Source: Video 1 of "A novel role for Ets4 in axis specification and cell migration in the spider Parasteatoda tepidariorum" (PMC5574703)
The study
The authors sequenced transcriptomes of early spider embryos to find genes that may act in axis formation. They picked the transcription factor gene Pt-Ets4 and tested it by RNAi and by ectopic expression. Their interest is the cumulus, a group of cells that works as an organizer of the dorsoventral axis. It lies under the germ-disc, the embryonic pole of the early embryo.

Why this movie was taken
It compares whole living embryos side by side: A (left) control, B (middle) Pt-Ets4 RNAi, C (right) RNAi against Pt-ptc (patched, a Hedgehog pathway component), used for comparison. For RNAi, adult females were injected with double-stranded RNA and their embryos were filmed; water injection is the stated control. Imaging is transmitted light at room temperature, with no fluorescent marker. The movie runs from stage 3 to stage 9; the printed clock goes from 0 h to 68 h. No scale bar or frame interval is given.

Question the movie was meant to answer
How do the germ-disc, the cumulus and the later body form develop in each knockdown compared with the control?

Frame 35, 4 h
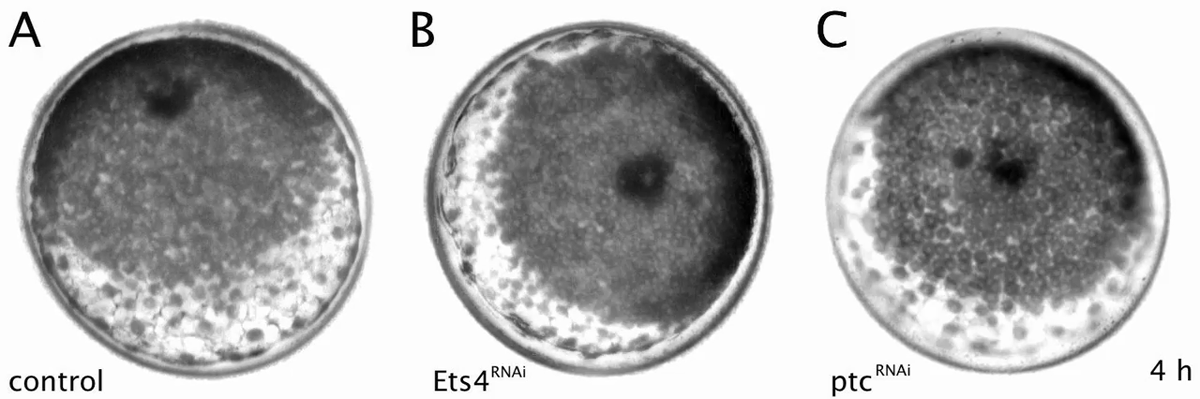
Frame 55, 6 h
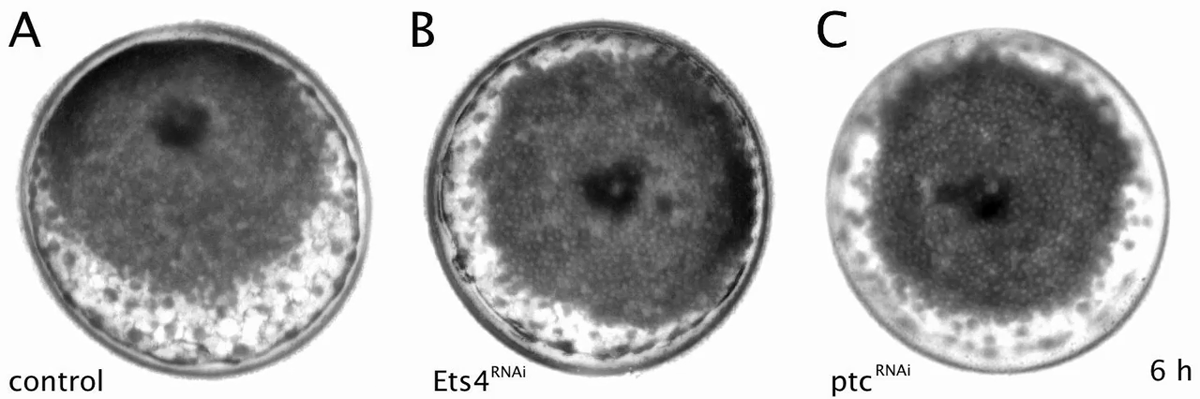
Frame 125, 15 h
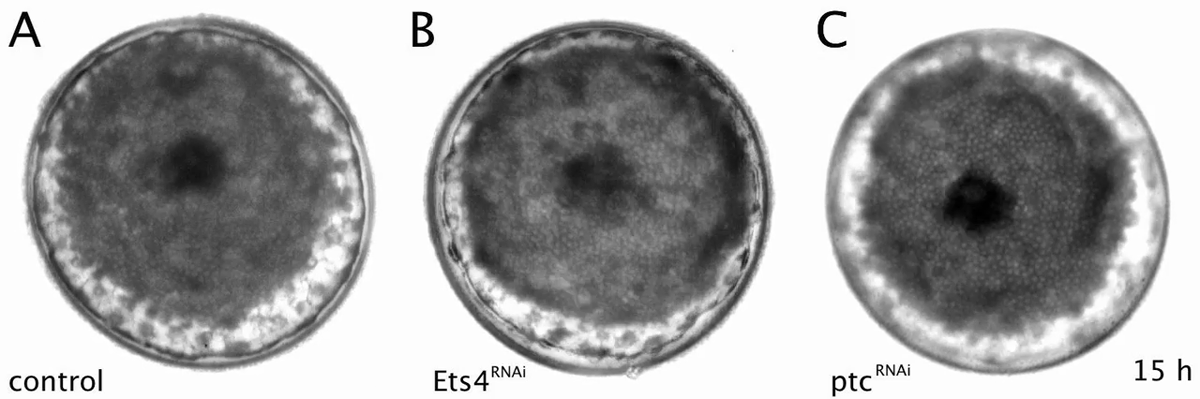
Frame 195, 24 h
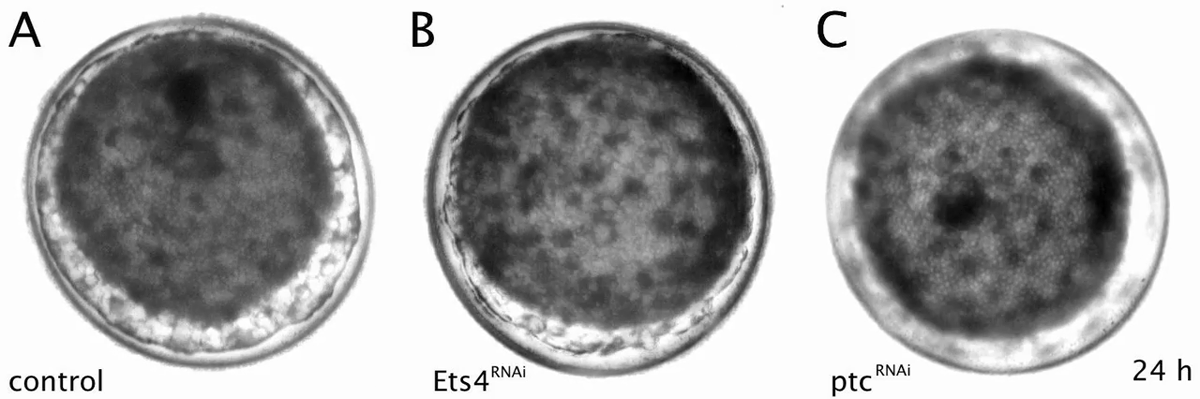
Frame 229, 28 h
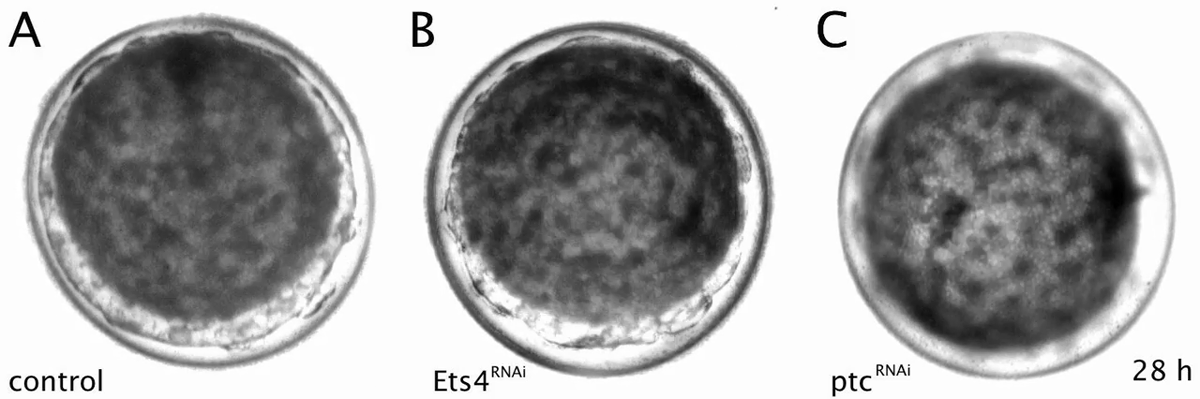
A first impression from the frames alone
The Ets4 cumulus forms but comes apart hours before the control cumulus starts to migrate. Seen: the Ets4 cluster is compact to about 11 h, loses its edge at 13-15 h, is fragmented by 17 h and scattered by 21-24 h. The control cluster stays compact until it leaves the centre at about 20 h. The ptc cluster also fails to migrate but keeps a dense core past 24 h. Inference: failed migration in Ets4 is probably a result of lost cohesion, and Ets4 maintains the cluster rather than founding it. The dispersal precedes migration, so traction during migration did not tear it apart.

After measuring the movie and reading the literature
Spider organizer scatters without Ets4: already published
In the one filmed spider embryo with Ets4 knocked down, the organizer cell cluster forms but then breaks up and scatters instead of migrating, as the source paper already reports; whether it truly breaks up before the normal time of migration cannot be settled, because the embryos are not at the same stage.

Two tests that would decide this could not be run: no movie labels cumulus cells in Ets4 RNAi, and only one such embryo is filmed. Order and cause therefore stay open.

In the spider embryo the cumulus collects under the centre of the germ-disc and later crawls to its rim to set the dorsal side. In 1 of 1 Ets4 knockdown embryo the cluster forms as a compact ring, sheds clumps at 16-17 h, is a broken chain at 18-19 h and is gone by about 23 h. Its largest piece holds 0.91 of local dark area at 16 h, 0.81 at 18 h and 0.15 at 22 h; the one control stays at or above 0.95 and the one ptc embryo at or above 0.97. Dark patches flow outward at 17.6-20 h in Ets4 but not in ptc. The control leaves the centre at 20-21 h.

The earlier softening, at 12-15 h, is weaker. Contrast and edge sharpness fall more in Ets4, but area grows in all three embryos, RMS radius rises no more than in control and there is no outward flow before 16 h. The control is not perfectly compact either: it leaves cells behind as it migrates.

"Hours before" is a clock statement, not a stage statement. Pore closure is about 3 h earlier in Ets4 than in control and deep-cell mottling about 5 h earlier. After either correction, fragmentation coincides with or follows control departure. Both clocks could be altered by the knockdown, and unlabelled mesendoderm entering then may be mistaken for cumulus cells.

That lost cohesion stops migration is untested. The non-migrating ptc cluster keeps its core, so failed migration alone need not scatter it. Yet cells given extra Ets4 also separate, and a fate change is possible because twist and hunchback are lost.

The paper already states the result: the thickening forms, integrity fails in stage 5, the cells disperse from 15 h, and Ets4 is required for maintenance. Fascin staining shows the spread. A second embryo in a supplement still has a central spot at stage 5, and penetrance varies widely. An independent study saw the same phenotype but names failed migration as the first visible defect, then dispersal. Only a rough time course and a likely stage offset are added here.

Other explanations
1. Stage offset makes the break-up look hours early. About 80% that an offset exists. The central pore signal halves near 12 h in Ets4 and 15-15.5 h in control; mottling away from the cluster rises by a third near 18-19 h in Ets4, 22 h in ptc, 24 h in control. With 3 h correction, fragmentation (19-22 h equivalent) coincides with control departure at 20-21 h; with 5 h it follows it. Against: both clocks may be altered by the knockdown, and escaped cells can add to mottling.

2. Mesendoderm entering from centre and rim hides or mixes with the cluster. About 40% contributes, 10% explains all. For: dark cells appear everywhere at the same time and carry no label; late wild-type stage-5 and early stage-6 discs have scattered central twi cells. Against: falling contrast, outward flow, fascin pattern.

3. Fate change first, dispersal second. About 35%, compatible with the best explanation. For: hb and twi lost, fascin reduced; the authors raise it.

4. Defocus, drift or display. Under 5% for the break-up; higher (about 20%) for the 12-15 h softening, which rests on contrast and edge sharpness. Surface cells remain visible in the crops; no large jump in panel B then.

5. Cell death. About 10%, untested; the patches keep moving.

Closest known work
PMC5574703 (opened): same movie, finding and conclusion. It lacks a quantified time course.

PMC9535882 (opened, passages on g4238 = Pt-Ets4): independent RNAi; normal until early stage 5, first visible difference is failure to start migration, followed by disassembly and dispersal. Same phenotype, opposite order to the reader's inference.

PMC4618530 (opened, passages): in Latrodectus and Cheiracanthium, the normal cumulus disperses only after reaching the disc edge, and other mesendoderm enters while it migrates. No knockdown.

PMC4982120 (not opened): germ-disc formation. Akiyama-Oda and Oda 2010 (ptc RNAi) known here only through the source paper.

Left as new: only a rough time course and the likely stage offset in one embryo.

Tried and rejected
Component tracking in Ets4 after about 21 h follows arbitrary patches, so late centroids, areas and sharpness were not used. Rim/inner brightness as a stage clock depends on illumination and tilt. The ptc pore was too weak to time. Control flow mixes migration with spreading (+1.06 at 13 h, +1.59 at 20.5 h), so ptc was the flow comparison. RMS radius and area failed to separate Ets4 from control before 16 h and are reported as evidence against early loosening. Ectopic-expression movies cannot serve as a repeat of the knockdown.

